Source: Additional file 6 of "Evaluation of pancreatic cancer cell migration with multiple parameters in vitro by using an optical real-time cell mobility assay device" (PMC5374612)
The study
The authors set up a TAXIScan assay, in which cells are filmed from below in a shallow horizontal micro-channel between two compartments, to study human pancreatic cancer cell lines and their response to the lipid lysophosphatidic acid (LPA).

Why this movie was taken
It is part of testing Ki16425, a compound that blocks LPA receptors. BxPC3 cells were pre-incubated with Ki16425 for 24 h, then lined up at one edge of the channel (bottom of each panel); 1 µL of LPA solution was injected on the opposite side (top) to form a gradient. The glass is collagen I-coated. Four panels, left to right: Ki16425 ("Ki") at 0, 0.5, 5 and 50 µM, all with 1 µM LPA. Transmitted-light images with no fluorescent marker. Images were taken every 5 min for 4 h at 37 °C; the file has more frames than that, so some are repeated or blended. No clock is printed. Scale bar 100 µm.

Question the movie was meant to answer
Does pre-treatment with Ki16425 alter how BxPC3 cells behave in an LPA gradient, and does any effect depend on dose?

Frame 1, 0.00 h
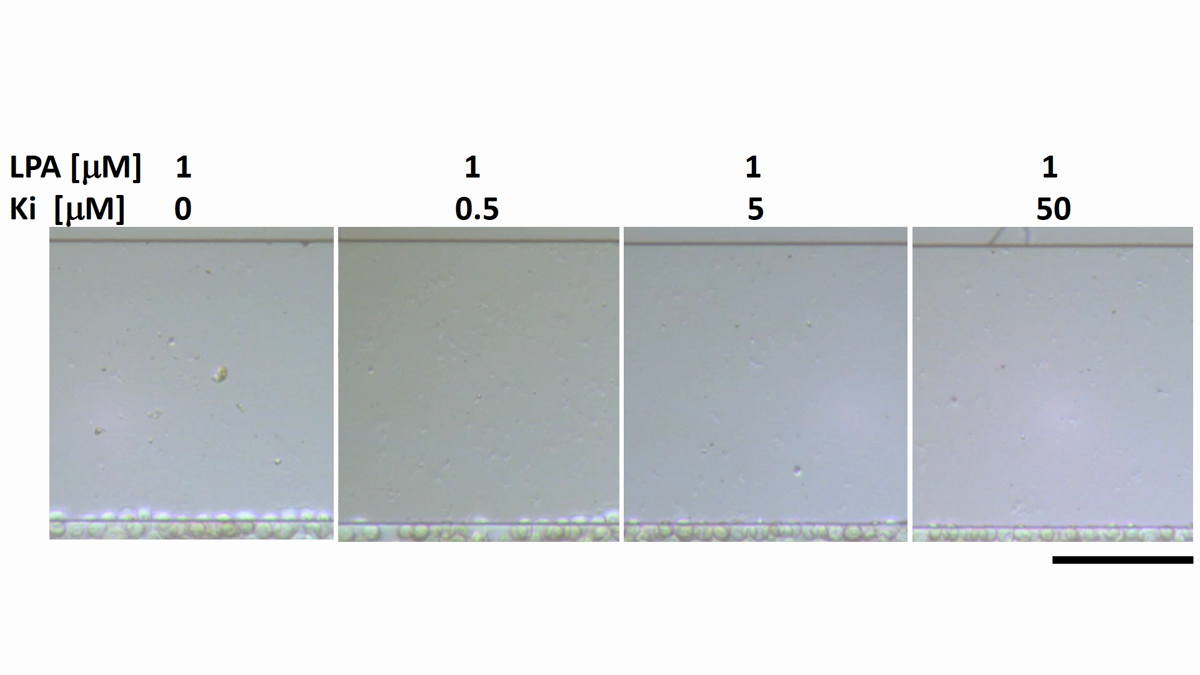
BxPC3 cells, a human pancreatic adenocarcinoma line of epithelial origin, wait at the edge of a shallow channel floored with collagen I, with LPA supplied from the far side. To enter, a cell must grip collagen through integrins, push out an actin-driven protrusion, and pull its body forward by myosin contraction. In other cells, LPA drives this through G-protein-coupled receptors: Gi signalling promotes PI3K and Rac activity and so protrusion, while G12/13 activates RhoA and contraction. Ki16425 mainly blocks LPA1 and LPA3, and LPA2 more weakly, so if those receptors drive the response, rising doses should progressively reduce entry or directional travel.

For now the cells in all four conditions are unpolarised. They are rounded, refractile and about 10 µm across, as expected of freshly detached cells that have not yet spread, and none shows a clear lamellipodium. The roughly 200 µm of collagen ahead holds only small particles and, in the untreated panel, one larger refractile body that may be a stray cell or debris. Some cells already bulge over the edge, most at 0 µM and at one end of the 0.5 µM row, probably from loading rather than migration. These unequal starts matter for later comparison, and without an LPA-free panel, basal motility cannot be separated from the LPA response.

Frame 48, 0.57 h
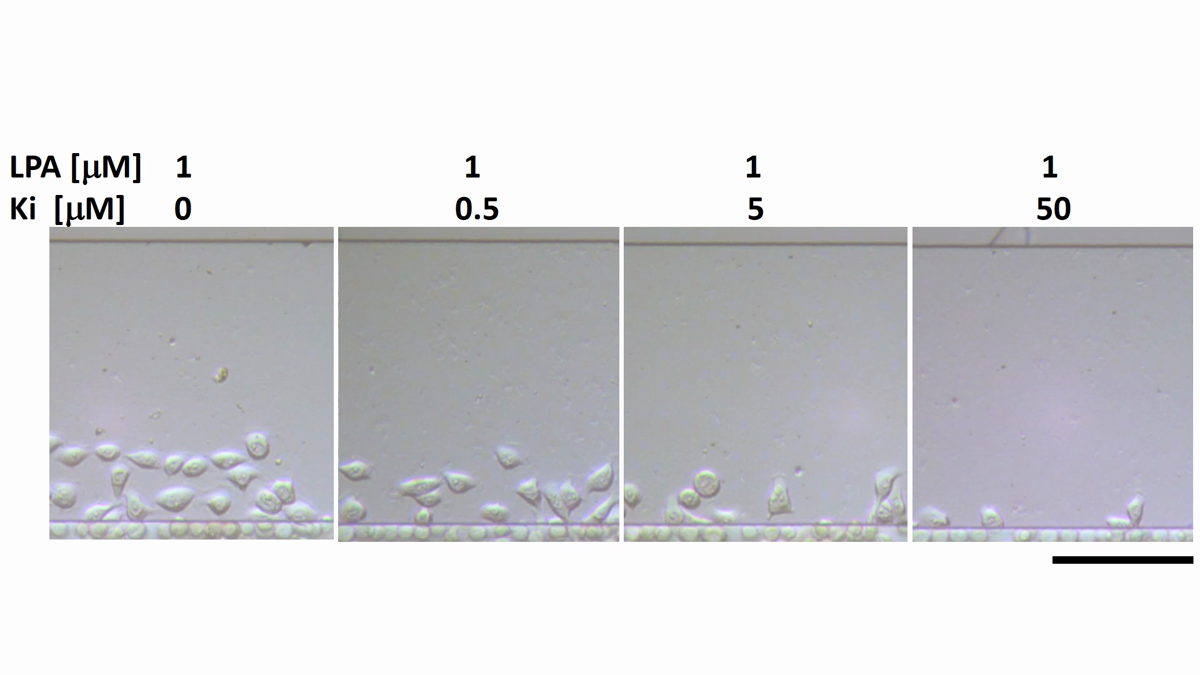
The BxPC3 cells have gripped the collagen and begun migrating, and Ki16425-treated cells advance less as the dose rises. The starting image is simply held until 0.11 h, so no adhesion lag can be read from it; by then cells in every condition were already bulging across the edge. They flattened into oval, teardrop or angular shapes, some with a visible nucleus, as expected once integrin adhesion and actin protrusion take hold.

Untreated cells form an almost continuous leading rank about 40-50 µm in, having advanced at about 1.5 µm/min since 0.25 h, with a second rank behind. About a dozen cells enter at 0.5 µM, mostly trailing that distance, and fewer at 5 µM, where a rounded lead cell has stalled near 30 µm. At 50 µM only about four remain over the edge; several that emerged early failed to progress, so sustained advance suffers more than first protrusion.

Reduced LPA1/3 signalling to Rac and RhoA probably explains this, although unequal starts and, at 50 µM, off-target or toxic effects could contribute. Many untreated leaders lie crosswise to the gradient, so body shape alone does not show directional sensing.

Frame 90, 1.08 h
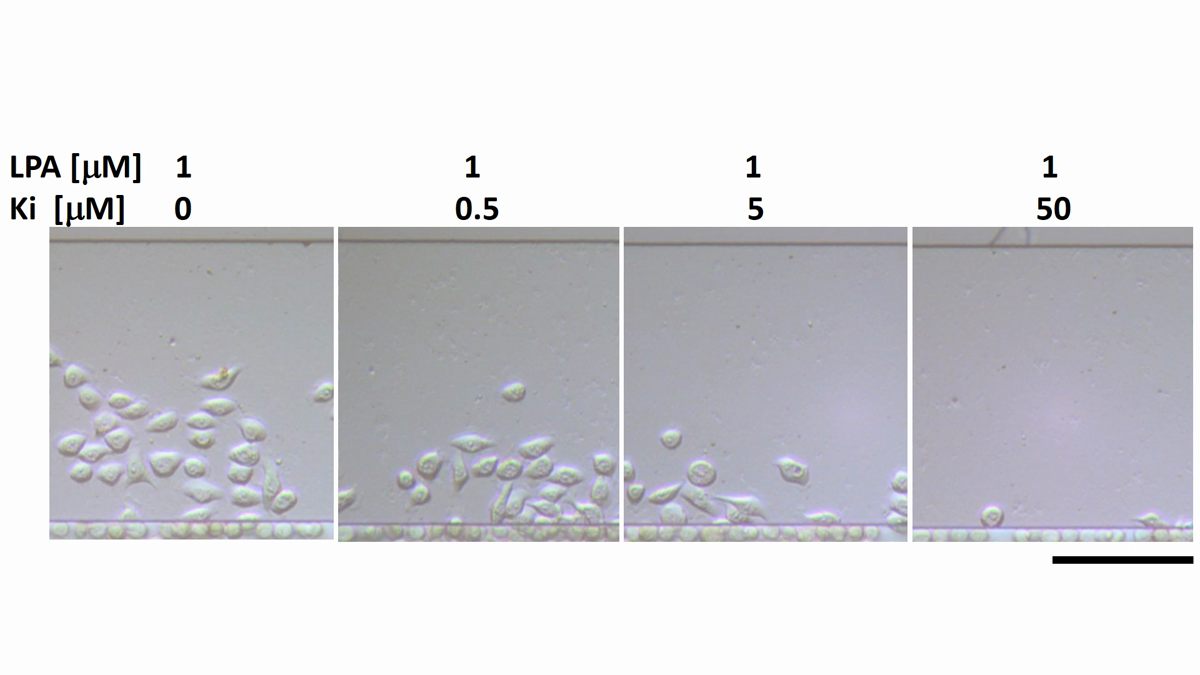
The untreated BxPC3 cells keep migrating, and the Ki16425 dose effect widens. Their leaders move from 45-50 µm to about 100 µm, roughly 1.6 µm/min, as the rank breaks into a dispersed population whose cells advance individually. One cell reaches the refractile body, which had stayed motionless, so that was probably debris.

At 0.5 µM, more cells enter and one reaches about 95 µm, nearly untreated speed, but most remain within 60 µm. Low-dose inhibition therefore seems to delay recruitment more than it slows the fastest cell. At 5 µM, few advance: one small cell overtakes the stalled round cell and reaches about 60 µm. That large, persistently round cell may be in mitosis, so its stall need not reflect the drug.

At 50 µM, cells fail to sustain advance: an elongated cell extends, then shrinks back flat against the edge, while another stays round there. Protrusion without stable polarity fits reduced LPA-receptor input to Rac and RhoA, though toxicity remains possible.

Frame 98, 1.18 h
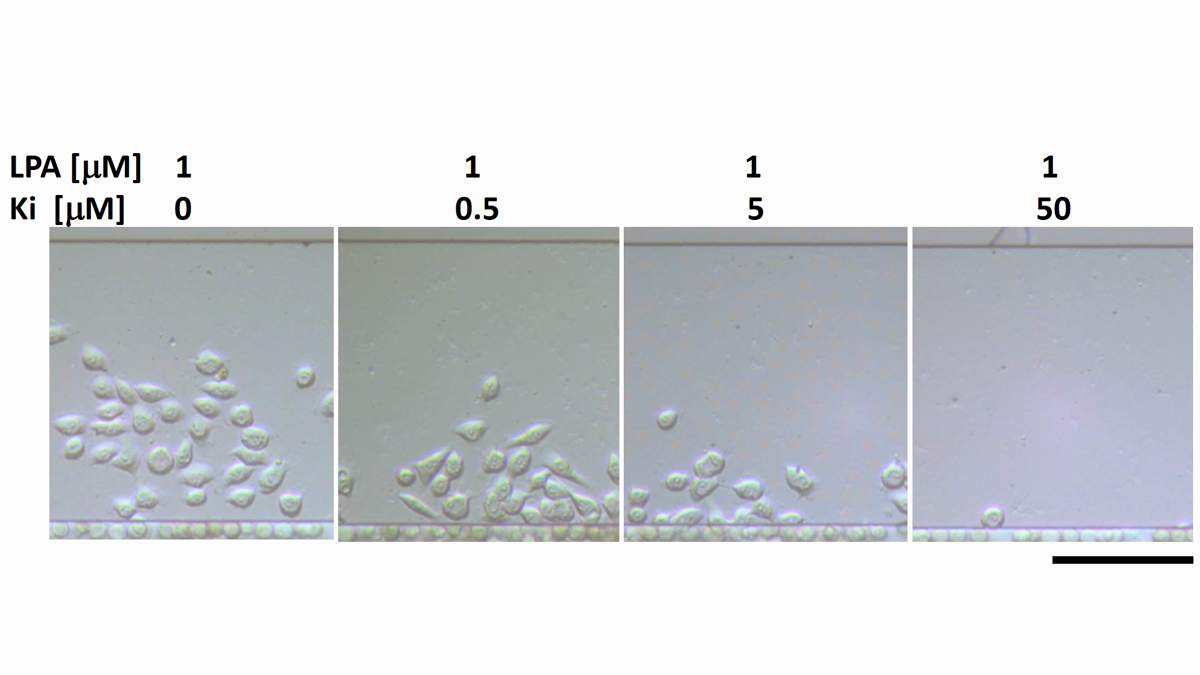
The untreated BxPC3 cells sustain forward travel, whereas protrusion at 50 µM Ki16425 collapses. Untreated leaders gain about 10-18 µm over two imaging steps, a little over 1 µm/min, and several now lie 110-135 µm in. One passes the refractile body, which stays behind, supporting the view that this is debris.

At 0.5 µM, the lead cell moves about 15 µm sideways but only a few micrometres up the gradient, while followers stretch into oblique spindles. Motility without steady forward progress hints at weaker directional bias, but crowding could also turn followers and one leader is not a test.

At 5 µM, the small leader gains about 14 µm, reaching roughly 75 µm, so an individual can still match untreated speed. The large round cell had carried a dense band across its middle, as a metaphase plate would; it now elongates with textured material toward its two ends and a clear centre, so it is probably entering anaphase. Its long stall is better explained by mitotic rounding than by receptor blockade.

At 50 µM, the flattened cell's protrusion is largely gone within one imaging step, leaving a sliver at the edge, and the round cell stays put. Weak adhesion or poorly stabilised Rac-driven protrusion could explain this, as could toxicity.

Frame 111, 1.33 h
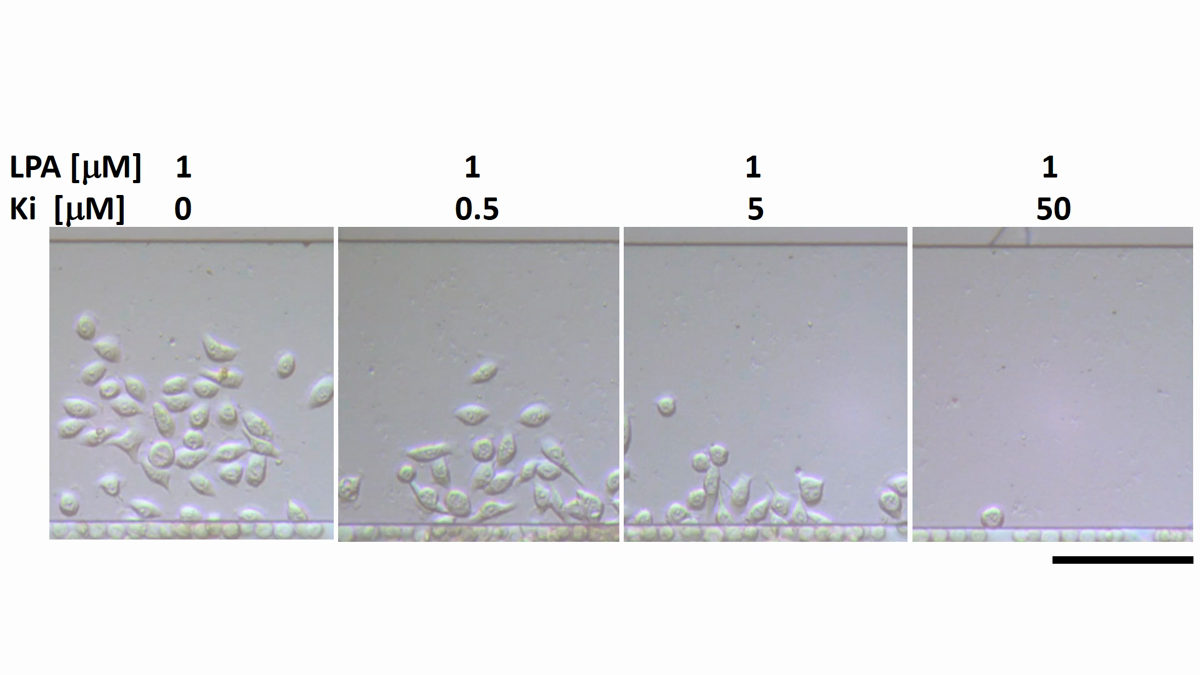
The BxPC3 cells keep advancing at every dose except 50 µM, but the untreated leaders have slowed. They gain only about 6-10 µm up the gradient, roughly 1 µm/min or less, and two also drift sideways; the furthest is near 140 µm. A flattening gradient or ordinary pausing could explain this. New cells continue to enter behind them, so recruitment persists.

At 0.5 µM, the leader turns back up the gradient, gaining about 11 µm to reach roughly 110 µm, and two followers keep pace. Its earlier sideways run was therefore probably temporary wandering, which weakens my suggestion of poorer directional bias.

At 5 µM, the large round cell is replaced by two smaller round cells side by side, most likely daughters. Its stall thus probably reflected mitotic rounding rather than receptor blockade, and Ki16425 at this dose does not prevent division. The small leader still gains about 10 µm.

At 50 µM, the edge sliver disappears and the remaining round cell neither polarises nor moves, leaving receptor blockade and toxicity unresolved.

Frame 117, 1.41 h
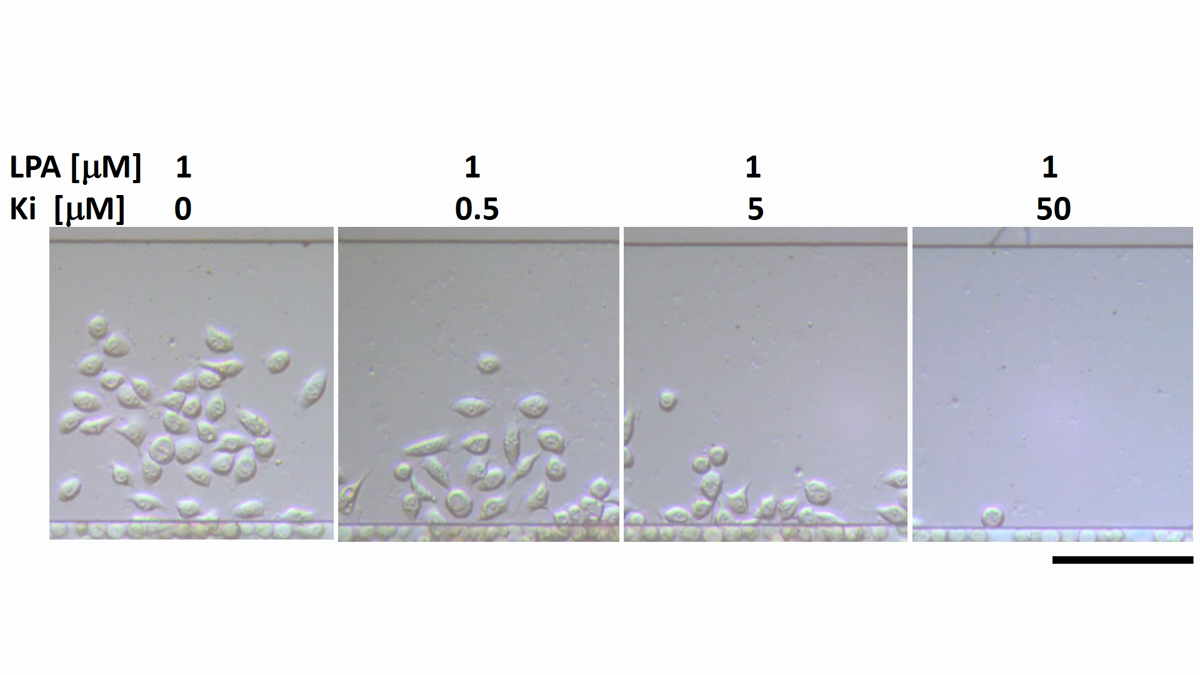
The BxPC3 cells now show the Ki16425 dose effect less in the speed of the leaders than in how many cells turn shape change into forward travel. Untreated leaders gain about 0-7 µm in this one imaging step; the furthest moves about 9 µm sideways with almost no advance. The leader and two followers at 0.5 µM gain about 6-7 µm each, so low-dose cells that have entered can match untreated speed. One of their spindle-shaped neighbours appears to lose its long tail as its body moves up, suggesting that rear release, probably by myosin contraction and adhesion disassembly, still works.

At 5 µM, the small leader gains only about 4 µm. The presumed daughters remain round and in place, as is common before respreading, while cells near the edge flatten or change shape with little net advance. Weaker receptor-driven polarity could explain this, as could crowding.

At 50 µM, the lone round cell still neither spreads nor moves, so blockade and toxicity remain indistinguishable.

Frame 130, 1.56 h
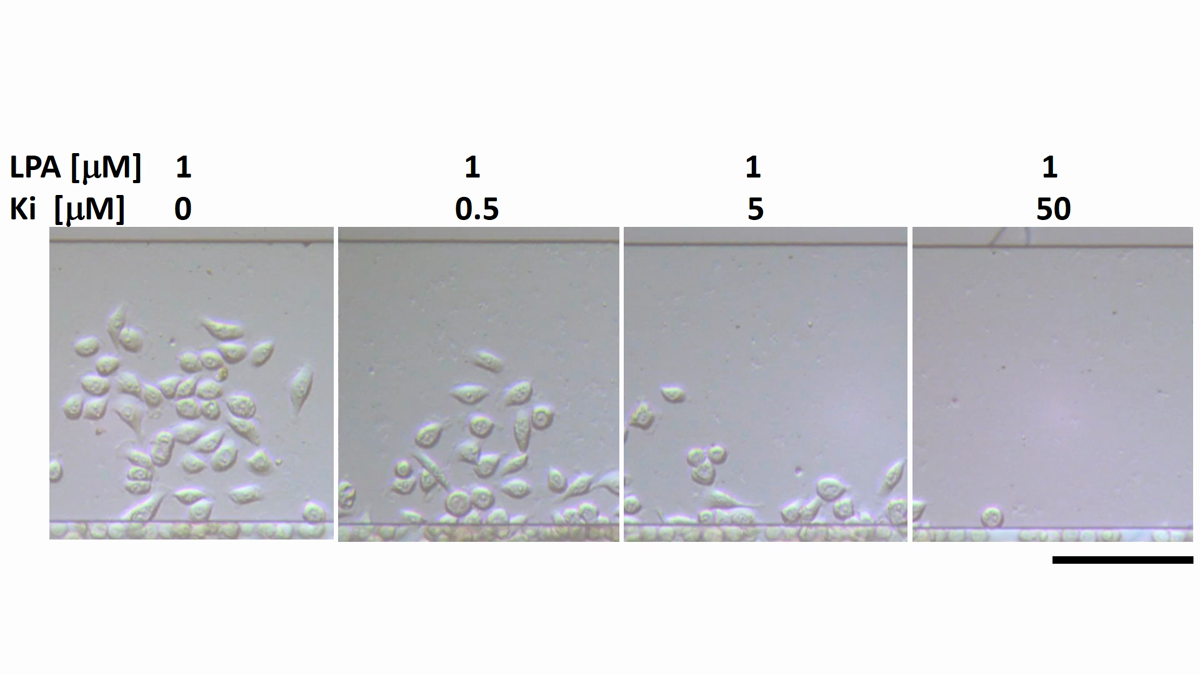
The BxPC3 cells past the edge keep migrating, but the front is slowing in all three conditions with leaders. The untreated front gains only about 4-8 µm, under 1 µm/min; its furthest cell, near 145 µm, moves two to three times as far sideways as forward. Cells behind it still gain up to about 14 µm, so the motility machinery is not exhausted; a shallower gradient far in is one possible reason. Among them, a large round cell that carried a dense central band now elongates into a two-lobed body, so untreated cells also stop to divide, and a rounded stall is not by itself a drug effect.

At 0.5 µM, the leader stretches crosswise and gains only a few micrometres while three followers gain 9-17 µm and close up behind it. Loss of polarity in one cell, rather than receptor blockade, may explain its pause.

At 5 µM, the small leader changes from round to oval with about 4 µm of progress, and the presumed daughters remain round.

At 50 µM, a new teardrop-shaped cell appears at the side of the view just beyond the edge and pushes further in, while the round cell stays put. Some cells can therefore still adhere and protrude, which argues against uniform toxicity.

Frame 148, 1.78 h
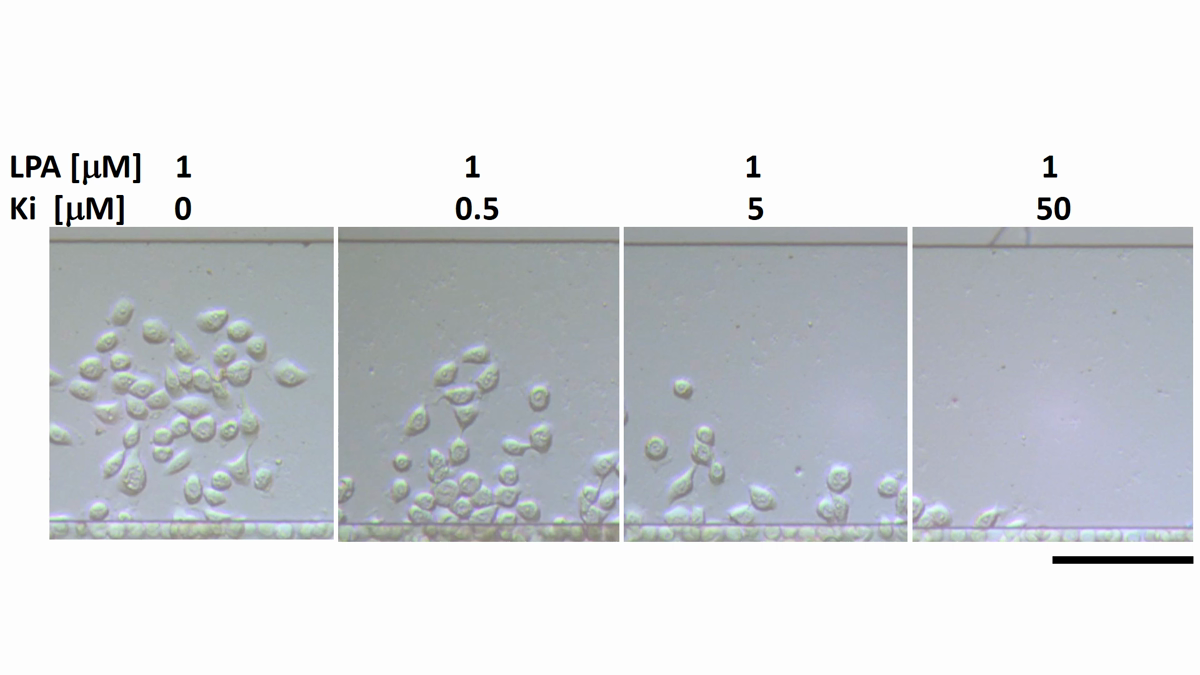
The BxPC3 cells at 50 µM Ki16425 now polarise late but barely advance. The long-stalled round cell bulges, then flattens into an oblique teardrop within the last imaging step, while another flattened cell emerges beside it and others push in at the side of the view. The round cell was therefore delayed rather than dead, which further weakens gross toxicity. All remain within about 20 µm of the edge, so sustained travel is still what they lack.

At 5 µM, the small leader gains only about 4 µm, and the cell behind it drifts roughly 20 µm back toward the edge, away from LPA. Its motility without forward bias fits weaker LPA-receptor guidance, though one cell could simply be wandering. The cluster containing the presumed daughters loosens, and one cell moves up.

The untreated front has nearly stalled at about 150 µm, while some followers trail long processes, suggesting slow rear release. At 0.5 µM, the leader also gains little as followers gather around it and recruitment continues at the edge.

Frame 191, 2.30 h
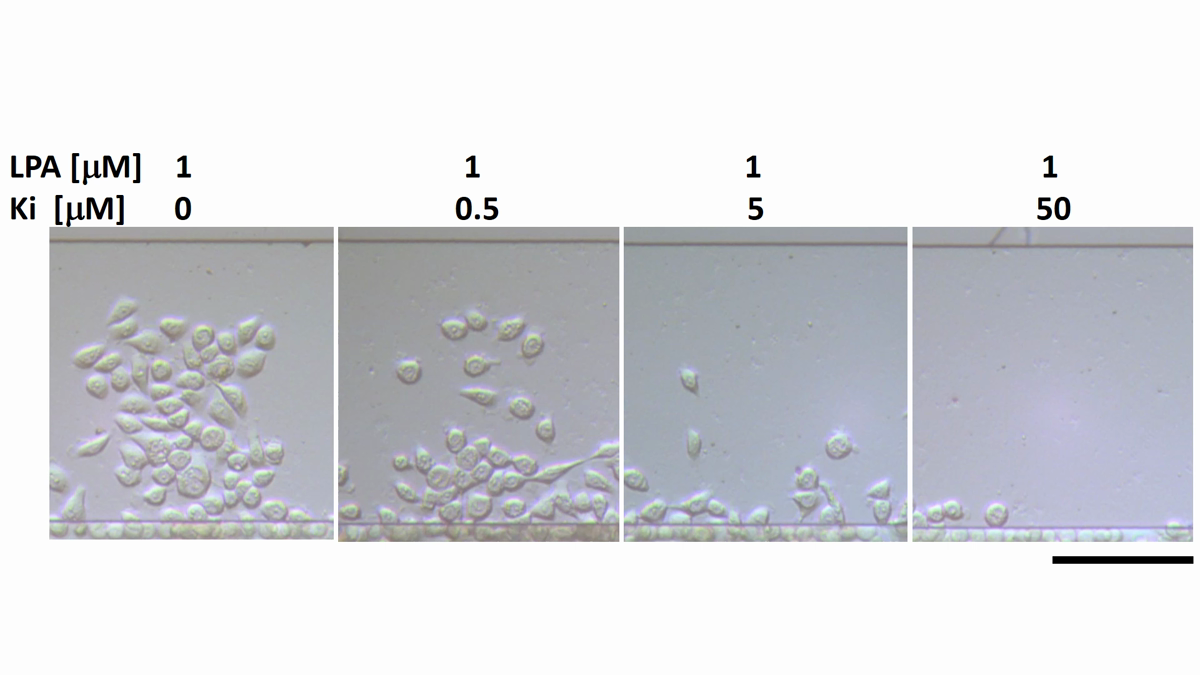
The BxPC3 cells now show separate Ki16425 effects: low dose delays migration, while higher doses impair persistence. The untreated front holds near 150 µm for the whole half hour although cells keep changing shape and followers fill in behind, so a position-dependent limit, perhaps a weakened gradient, is more likely than lost motility. Untreated BxPC3 cells in this study's other 1 µM LPA movies cross the whole channel, so the plateau belongs to this run rather than to the line.

At 0.5 µM, the leading group resumes, gaining about 25 µm to reach roughly 145 µm and almost matching the untreated front. Most others stay packed nearer the edge, where two cells appear joined in a long strand, suggesting retained adhesions.

At 5 µM, the leader gains only about 5 µm. Several cells behind it migrate back to the edge; one neighbour holds its place, drawing out a thin tether that then releases. Backward travel by several cells strengthens the case for weakened LPA guidance, although another cell elsewhere advances about 25 µm.

At 50 µM, the late teardrop cell rounds up again and from about 2.10 h shows a dense band across its middle, as a metaphase plate would; a large round cell in the packed group at 0.5 µM shows one too. This renewed stall is therefore probably mitosis rather than failed polarity, and it argues further against gross toxicity.

